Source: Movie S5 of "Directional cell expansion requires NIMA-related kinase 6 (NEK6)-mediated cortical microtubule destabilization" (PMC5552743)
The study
The authors compare wild-type Arabidopsis thaliana seedlings with nek6-1, a severe loss-of-function mutant of the NIMA-related kinase NEK6, and image living epidermal cells to ask what NEK6 does to the microtubules lying under the plasma membrane and to cell growth.

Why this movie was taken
It is one of several time-lapses following individual microtubules in the mutant. It shows part of one cotyledon epidermal cell of nek6-1. Microtubules are labelled with GFP-TUB6 (a GFP-tagged β-tubulin), shown in white on black. Cotyledons were used because their microtubules are sparser and easier to follow than those in hypocotyls. Single panel, spinning-disk confocal, one image every 2 s; the printed clock runs from 0 to 126 s. A small circle added by the authors marks the plus end of one microtubule. The scale bar is probably 2 µm, as in the matching figure; the movie itself does not state its length.

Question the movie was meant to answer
How do the marked plus end and the rest of that microtubule behave over time in a cell lacking NEK6 function?

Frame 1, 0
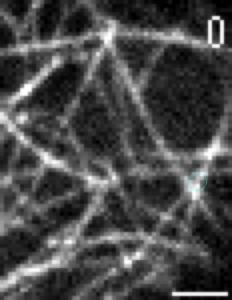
The microtubules of this nek6-1 cotyledon cell form a cortical array, a sheet of tubulin polymers held just beneath the plasma membrane. Known from other work, each plus end switches between growth and rapid shrinkage, while minus ends are mostly stable or slowly lose subunits. New microtubules often branch from existing ones. Encounters can lead to bundling, crossing or collapse, and katanin can sever crossovers. The array guides cellulose deposition and so helps set growth direction. NEK6 associates with microtubules and phosphorylates β-tubulin in vitro, and its loss causes ectopic epidermal outgrowths, so the movie asks how one microtubule behaves without it.

At clock 0 the array is an open mesh with no single dominant orientation, and filaments meet at varied angles around nearly empty patches of cortex. GFP-TUB6 reports polymer amount, so the brighter stretches are probably bundles and the brightest nodes are overlaps. Several microtubules are bowed rather than straight, which may reflect bending forces or how they grew. One bright segment in the close-up appears to stop short of a neighbouring microtubule, but its polarity cannot be read from one frame. The marked plus end sits at a bright junction, so its own lattice is not yet separable from its neighbours, and growth or shrinkage remains to be seen.

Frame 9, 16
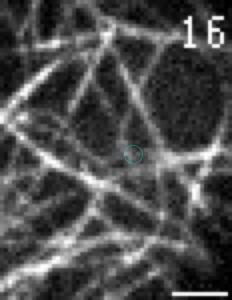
The marked microtubule is probably swinging sideways, not just growing or shrinking at its tip. At clock 0 a strand slants from the bright junction toward a lower crossing. Its upper part then shifts across the neighbouring gap while the lower part stays near that crossing, so by clock 16 the strand stands almost upright. The marked end travels with it, about 2.5 µm if the bar is 2 µm, and almost 1 µm of that comes in the last 2 s. That final step is faster than plant plus ends usually grow. Bending, slippage or uncertain tracking of the now faint tip could explain it, and some growth may be hidden in the path.

Cortical microtubules are normally held to the membrane, so a swing suggests this distal stretch is weakly attached and pushed by streaming or motors (a guess). Nearby, a small hook disappears and a straight strand sharpens within seconds, possibly another loose segment realigning. Without wild type, none of this can be assigned to NEK6 loss.

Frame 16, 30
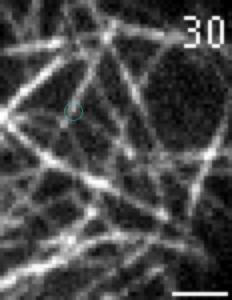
The marked plus end is now probably growing: polymer appears behind it as it crosses the gap toward the strand descending from the upper junction. Between clock 16 and 30 the end moves about 2.6 µm (if the bar is 2 µm), roughly 11 µm/min. A short segment behind it becomes bright by 22, and a faint, straight filament links this segment toward the tip by 24–30, where the cortex was nearly empty before. Polymer gained behind a moving tip fits growth, not depolymerization. The speed is well above usual plant growth, so part of this stretch may have been loose and out of focus before it settled on the cortex (a guess). Advance is uneven, with a near stall at 22–26, though the tip is faint enough for tracking error to contribute.

The strand that swung earlier has come to rest, almost upright above the lower crossing and about 0.9 µm from where it started. If it is the body of the marked microtubule, the polymer now bends between this strand and the new stretch, as expected when part of a microtubule is detached from the membrane and then displaced. The junction beside the empty patch dims from about 28, suggesting polymer loss or unbundling.

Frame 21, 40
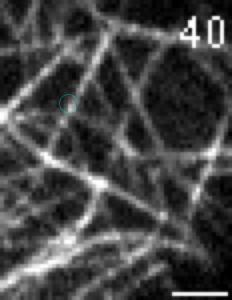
The marked plus end has stopped its fast advance and is probably paused. From clock 30 to 40 its tracked position shifts only about 0.3 µm net (if the bar is 2 µm), with back-and-forth steps no larger than the likely tracking error. The faint, straight filament between the bright segment and the strand from the upper junction persists behind it, so the microtubule is not shrinking either. The tip lies against that strand, where the encounter may obstruct it, or association with that polymer or a bound protein might stabilise it (a guess).

That strand becomes straighter and brighter near the junction, and a faint extension below the tip grows clearer until it reaches the diagonal bundle. Another microtubule may be growing along this path, but a pre-existing faint one coming into focus is also possible. The bright spot just beyond the tip stays put on this line, supporting a separate polymer or overlap.

Nearby, the horizontal bundle at upper left fades within about 6 s, its bright end retreating leftward, consistent with rapid depolymerization of one member and leaving a faint filament.

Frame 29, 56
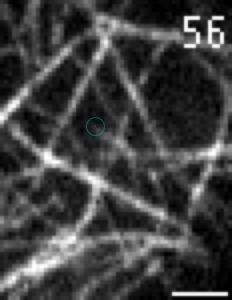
The marked microtubule probably grows a little across the strand descending from the upper junction, then enters catastrophe and shrinks back. From clock 40 to 46 its plus end moves about 0.5 µm into the gap beyond that strand (if the bar is 2 µm), near 5 µm/min, a usual plant growth speed. After clock 48 it reverses, recrosses the strand and travels about 1.7 µm by clock 56, roughly 13 µm/min, typical of depolymerization.

The polymer itself supports this direction. A faint, straight filament linked the strand to the short bright segment beyond it at clock 42; by 56 the part nearest the strand is dark, while signal remains ahead of the retreating tip. The bright spot on the strand also evens out, as expected if it was an overlap. The earlier pause against the strand therefore looks like an encounter that ended in crossing, with catastrophe coming only after the tip had passed into the open cortex.

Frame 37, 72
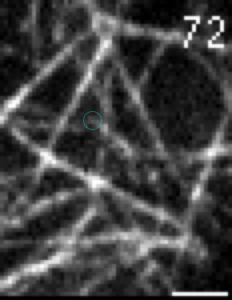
The marked microtubule is probably rescued: it stops shrinking and regrows toward the strand from the upper junction, close to the path it lost. Its plus end retreats another 0.6 µm between clock 56 and 58 (if the bar is 2 µm), about 19 µm/min. By 60 the mark already lies about 0.4 µm back toward the strand, then is missing at 62, perhaps because the tip was lost among overlapping polymers, so the moment of rescue is uncertain. From 66 to 72 the end advances about 0.6 µm, near 6 µm/min, a usual growth speed. The bright segment behind it lengthens in the same direction, supporting a surviving body on that side. A faint filament meets the path here, so overlap adds some signal, and might have helped rescue (a guess).

Below, the bowed microtubule on the diagonal bundle fades where it joined, leaving a straighter strand with an apparently free end by 66. That end barely shortens afterward, so local severing or detachment is as plausible as depolymerization. Beside it, another filament appears and extends to the same junction, which brightens around 70, consistent with new overlap.

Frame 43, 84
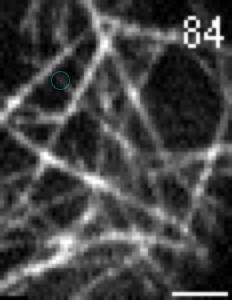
The marked microtubule keeps growing after its rescue and crosses the strand from the upper junction a second time, but on a new line. Its plus end covers about 1.8 µm in 12 s (if the bar is 2 µm), near 9 µm/min, fast for a plant plus end. It jumps forward by 74, slows against the strand at 76–78, then advances about 1 µm into the gap beyond. The faint filament that now joins the strand to the bright segment lies about 0.3–0.4 µm closer to the upper junction than the one lost before, with the offset largest near the strand, while the strand itself has not moved. Either the regrowing end set off at a slightly different angle, or this distal stretch is loosely attached and was pushed aside (a guess). The new tip is barely above background, so the uneven speed may partly be tracking error. The slowdown at the strand may be a brief obstruction, or simply a tip hidden by overlap.

The faint filament that met the path at 72 disappears from this side of the strand by 74, probably by shrinking, while regrowth continues without it. On the far side, a short horizontal microtubule or bundle brightens where it meets the strand, and stays there, consistent with added polymer or a stalled end.

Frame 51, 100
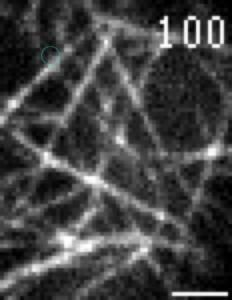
The marked microtubule keeps growing away from its presumed body, meets the diagonal bundle at upper left and probably crosses it. Its plus end covers the rest of the gap by clock 86, about 0.5 µm in 2 s (if the bar is 2 µm), too fast for ordinary growth, so the faint tip was probably already further ahead at 84. From 86 to 94 it stays against the bundle with no steady advance, and by 98 the mark lies just beyond. Net displacement to clock 100 is about 1 µm, near 4 µm/min. The delay resembles the earlier encounter at the strand and could be a brief obstruction, but overlap with the bundle hides the tip. No catastrophe is visible here.

Below the diagonal bundle, the filament continuing the line of that strand fades between 86 and 98, leaving a stub at the crossing, consistent with depolymerization. Further down, a short strand now reaches the thick lower bundle, consistent with growth or realignment.

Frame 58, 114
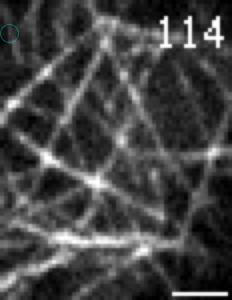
The marked microtubule clears the upper-left bundle and keeps growing into the cortex beyond, without visible catastrophe. Its plus end stays beside the bundle from clock 100 to 104, where a shift of about 0.6 µm along it (if the bar is 2 µm) is probably tracking error. From 102 to 114 the end gains about 1.5 µm, near 7–8 µm/min, but unevenly, with one fast step and one stall. A faint filament trails the tip, and a bright node remains where the path met the bundle, supporting my crossing reading; the link between them is too dim to be sure.

Below, the thick bundle is remodelled. Its horizontal part straightens and brightens, a strand joins its left end by 110, and its connection to the lower-left arm weakens. Polymer gain on one path and loss or unzipping on the other would explain this. The diagonal bundle's lower tip shortens by 104, probably by depolymerization, while a new filament appears in the empty patch by 108, through growth or reattachment to the cortex.

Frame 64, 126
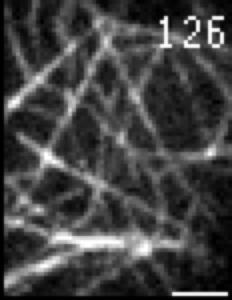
The marked microtubule ends the movie still growing, after an interruption just before clock 120, and its stretch beyond the upper-left bundle probably shifts sideways. Its plus end carries no mark at 116 and 118, then reappears about 0.5 µm to one side (if the bar is 2 µm), so a brief shrinkage or a tracking gap are both possible. From 120 to 124 it advances about 0.55 µm, near 8 µm/min. By 126 a clearer filament joins the bundle to the last marked region, but its base lies about 0.6 µm farther from the upper junction than the node where the path met the bundle at 114, and that node has faded. A loosely held microtubule sliding or zippering along the bundle would do this; another polymer growing to the bundle could too. The mark is gone at 126, perhaps because the tip left the field.

Meanwhile another microtubule undergoes catastrophe. The strand above the central crossing on the diagonal bundle is a stub by 122, shorter at 124 and absent at 126, losing about 14 µm/min, and the crossing dims as overlap is lost. The lower-left arm rejoins the thick bundle from 120, probably by growth or zippering.

Dynamic instability, including probable rescue, persists in nek6-1, but NEK6's contribution cannot be judged without wild type.

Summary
Cortical microtubules in this nek6-1 cell form an open mesh beneath the plasma membrane. Individual turnover remodels the array while its main junctions persist, and the marked microtubule also moves sideways.

From clock 0 to 14 a strand running from a lower crossing to the mark swung about its fixed foot, carrying the marked plus end across the gap. Its length stayed near 1.6–1.8 µm (if the bar is 2 µm), so this was displacement rather than net growth. The strand then rested about 0.9 µm from its start. From 14 to 30 the end advanced about 3.6 µm toward the strand descending from the upper junction, with polymer appearing behind it. It paused there from 30 to 40, crossed by 46, then underwent catastrophe and shrank about 2.3 µm from 48 to 58. It was probably rescued around 58–64, regrew on a displaced line, recrossed the strand by 84, stalled at the upper-left bundle from 86 to 94, and grew beyond it until about 124.

Meanwhile, one neighbour depolymerized completely by 126, and the thick lower bundle, bowed at clock 0, became straighter and brighter.

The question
The movie answers this largely. The marked plus end shows growth, pause, catastrophe, probable rescue and renewed growth (about 6 µm/min from 72 to 100). The shrinkage at 48–58 and regrowth at 66–84 are clearest, because signal is lost and regained behind the mark. Growth at 14–30 is supported by new polymer, but at about 13 µm/min some of that stretch may have been loose and out of focus already.

The rest of the microtubule is displaced and bent. The swung strand is probably its body, because its upper end travels with the mark; it then turns toward the bright segment and the new distal stretch. After rescue the distal polymer lies 0.3–0.4 µm from its former line although neighbouring bundles do not move. This is what a microtubule partly detached from the membrane should do, since cortical microtubules are normally held along their sides to it (PMC4715342). Overlaps hide the joins, no minus end is identifiable, and detachment is inferred from sideways motion, not seen in depth. NEK6 is thought to promote removal of aberrant microtubules (PMC13714603), and a displaced polymer that lasts fits that idea, but without matched wild type the movie cannot show that NEK6 loss caused it.

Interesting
1. The strand swung at constant length with its foot fixed at the lower crossing. Motors, streaming or release of bending could drive it. Confidence is high for the swing, moderate that it is the marked body, and low for the cause. TIRF imaging of membrane contact, with actin or streaming blocked, in both genotypes would test it.

2. Rescue occurred near the persistent bright segment, where another filament met the path by 72, and regrowth took a new line. Overlaps or proteins such as CLASP might promote rescue, and weak attachment might allow the new angle. Confidence is high for the offset and low for the causes, from one event with the mark missing at 62. Two-colour imaging of CLASP and tubulin over many rescues would help.

3. The plus end slowed at the strand (30–40, 76–78) and the upper-left bundle (86–94), then apparently crossed each time. Crossovers may hinder growth briefly without forcing catastrophe or bundling. Confidence is moderate for the delays and low for the cause, since overlap hides the tip. Labelling EB1 and scoring outcomes by encounter angle in both genotypes would help.

